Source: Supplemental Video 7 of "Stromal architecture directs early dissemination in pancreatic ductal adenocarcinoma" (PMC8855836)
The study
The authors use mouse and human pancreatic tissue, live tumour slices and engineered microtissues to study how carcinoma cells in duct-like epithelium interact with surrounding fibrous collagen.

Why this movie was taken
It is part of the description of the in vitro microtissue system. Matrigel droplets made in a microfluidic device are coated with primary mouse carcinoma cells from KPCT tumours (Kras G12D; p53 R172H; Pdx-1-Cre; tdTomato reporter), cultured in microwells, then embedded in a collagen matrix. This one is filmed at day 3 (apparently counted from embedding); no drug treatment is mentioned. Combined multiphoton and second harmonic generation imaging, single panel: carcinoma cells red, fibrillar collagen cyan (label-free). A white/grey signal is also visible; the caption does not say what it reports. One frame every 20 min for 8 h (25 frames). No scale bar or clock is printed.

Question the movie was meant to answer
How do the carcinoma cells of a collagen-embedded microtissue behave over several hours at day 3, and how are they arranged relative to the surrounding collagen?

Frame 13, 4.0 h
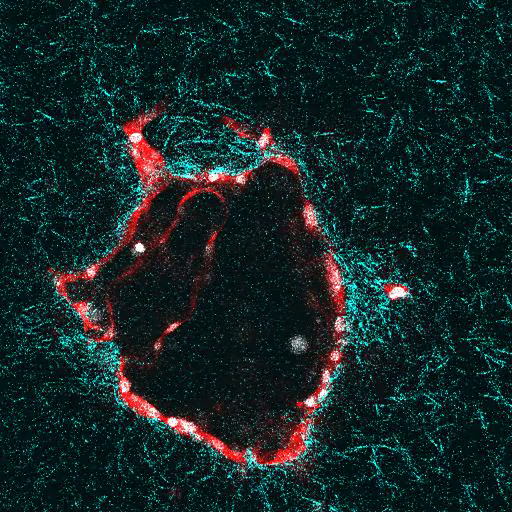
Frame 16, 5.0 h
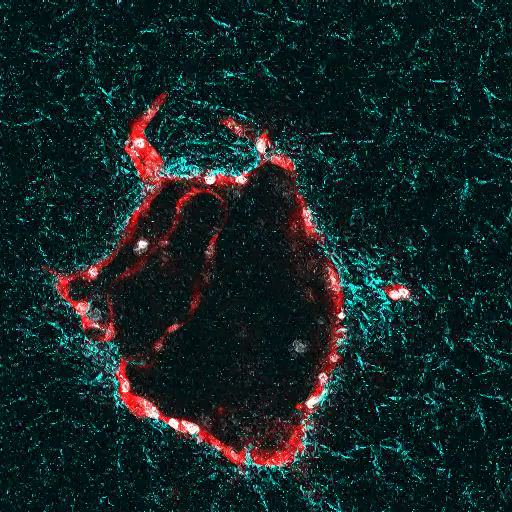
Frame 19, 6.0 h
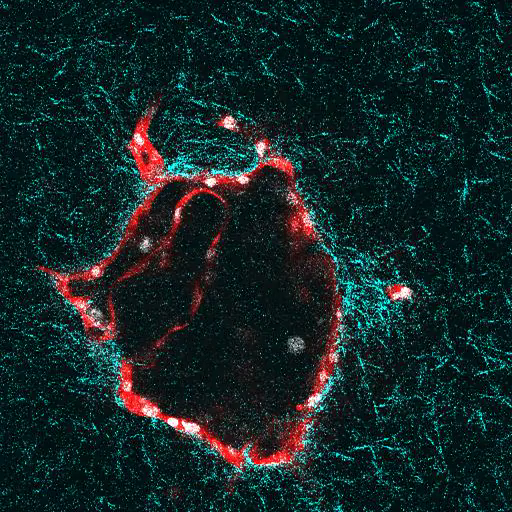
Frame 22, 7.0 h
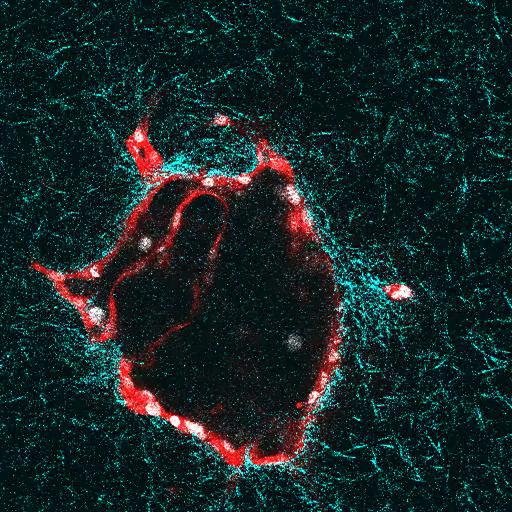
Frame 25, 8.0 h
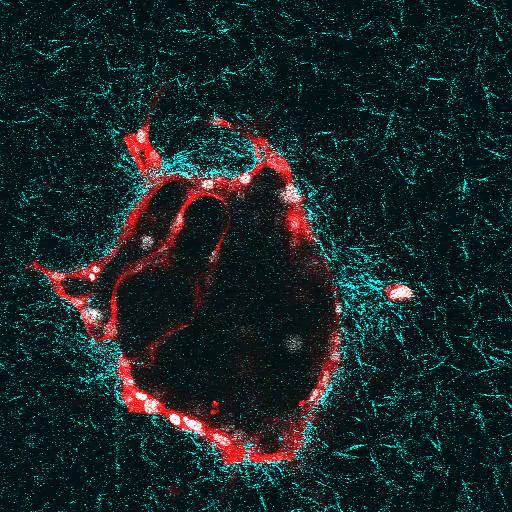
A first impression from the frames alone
A tdTomato-free, DNA-free hole opens inside the thick invading extension while its leading process fades. Seen: the extension is filled with tdTomato until about 5.3 h. A sharp dark hole is then clear by 6.0 h and stays in place through 8.0 h, ringed by tdTomato and becoming somewhat elongated. It has no white signal, so it is not a nucleus, and no obvious fibrillar collagen. The notes do not mention it. Known: duct-derived carcinoma cells can polarise and open microlumens, and KRAS-mutant cells can form large macropinocytic vacuoles. Inference: the extension may be opening a lumen, holding a large vacuole, or separating between two cells. A lumen would mean the invading strand keeps ductal architecture rather than acting as a solid cord. A section moving into an existing cavity or a gap between cells would look the same.

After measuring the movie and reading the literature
A hole appears inside an invading cancer strand
In one strand of mouse pancreatic cancer cells pushing into collagen, a small dark pocket appears and stays for two hours, but one optical section cannot tell a new duct-like space from an existing cavity moving into view or a vacuole.

What is needed to call this a lumen is absent from the movie: depth, a membrane or apical marker, and a fluid tracer. The one prediction that could be tested, growth after opening, failed: the pocket's area falls from 50-55 to 36 pixels over two hours.

The pocket itself is real, in one strand of one movie. A thick strand with several nuclei extends into collagen at the upper left of the microtissue. From 6.0 to 8.0 h a closed region of low tdTomato sits in its body in 7 of 7 frames and in none of the 18 before. Smoothed red is 83-114 inside a strand of about 235, whose earlier minimum was 183-214 in frames 1-13. It is nearly nucleus-sized and elongated along the strand. It has no nuclear stain (green 28-39, against about 200 in the leading nucleus) and no visible fibre.

The first reader's timing needs correction. A dim axial slit is measurable from about 4.7 h, then the signal steps down between 5.7 and 6.0 h. Compression does not explain the step: blurred copies of the later frames keep the hole. The slit is off-centre and about 5 pixels from the later hole, so the two may not be one structure. The leading process does fade, while the strand body keeps its section area.

Two readings tie. Cells may have parted along the strand axis: pancreatic cancer organoids in collagen open central fault lines that become microlumens, some of them transient. Or the section slid into a cavity already present: a sudden appearance followed by shrinkage fits this, and a nucleus and the leading process leave the plane in the same hours. Against the second, neither the field nor the strand shows an unusual jump at onset. A vacuole is less likely but open. Two other red-ringed gaps in this movie, at least one of them where a nucleus had left the plane, warn against reading a ring as a lumen.

None of four other movies shows the event; two are too saturated to exclude it. The source paper's microtissue figures, including the enlarged day 3 panel, and the passages read do not point out a cavity in an extension.

Verdict: observation confirmed with a corrected onset; 'opens' and 'lumen' are untested. If it were a lumen, only the setting and early timing would add to published work.

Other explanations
C. Large intracellular vacuole (about 18%). For: KRAS-mutant cells, smooth outline in frames 20-21. Against: axial slit beforehand; nearly nucleus-sized, whereas CYRI-B-positive vesicles in PMC11219039 average about 1 um and last about 40 s. Fused or degenerative vacuoles are not excluded.

D. Unstained nucleus, tdTomato-negative cell, or a plug of non-fibrillar matrix (about 10%). Nuclei here are normally white with high red; not otherwise testable.

E. Noise, compression or display (about 2%). Seven consecutive frames, far below the strand's earlier range; degrading the frames does not abolish the hole.

Counting against a special meaning: red-ringed gaps also occur at two other places in this movie. One at (265,155) in frames 21-24 has green 72-83 and sits where a bright nucleus left the plane beside collagen; one at about (96,331) in frames 24-25 is a loop in the left extension beside a pale disc, not characterised further. So an enclosed dark ring does not imply a lumen.

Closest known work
Nearest: PMC11269295 (opened, passages). Murine PDAC organoids in collagen: clear microlumens form by fluid intake along a central fault line in branches, some transient and deflating; dark lumens form by apoptosis; F-actin, PKC-zeta and MUC1 mark them. Same: axial slit and clear cavity in a branch. Differs: late thick branches (about days 9-13), many lumens, markers and dextran.

PMC9445099 (opened, passages): the same system from single cells; leading cells retract, branches thicken, fault lines precede microlumens that nucleate, swell and fuse. Differs: swelling is shown there; here the pocket does not grow.

PMC12238380 (abstract only): lumen nucleation and fusion in MDCK, pancreatic and epiblast systems.

PMC11219039 (opened, passages): KPC macropinocytosis, vesicles about 1 um.

Left as new: only the setting, a thin strand leaving a preformed duct-like shell at day 3, and only if the pocket is a lumen.

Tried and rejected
Noise: rejected. Compression as the cause of the abrupt onset: my own earlier idea, rejected by degrading hole frames. Steady slit-to-hole growth in one place: not supported. Swelling after opening: not found; the area falls. Field-wide or local jump at onset: not found, though this cannot exclude a slow change of plane. Nuclear stain or fibre in the hole: not seen. Ring at (265,155) and movie 8's ring on a detached cell as repeats: rejected. Searches on strand lumens, vacuoles and this microtissue system gave no closer paper.

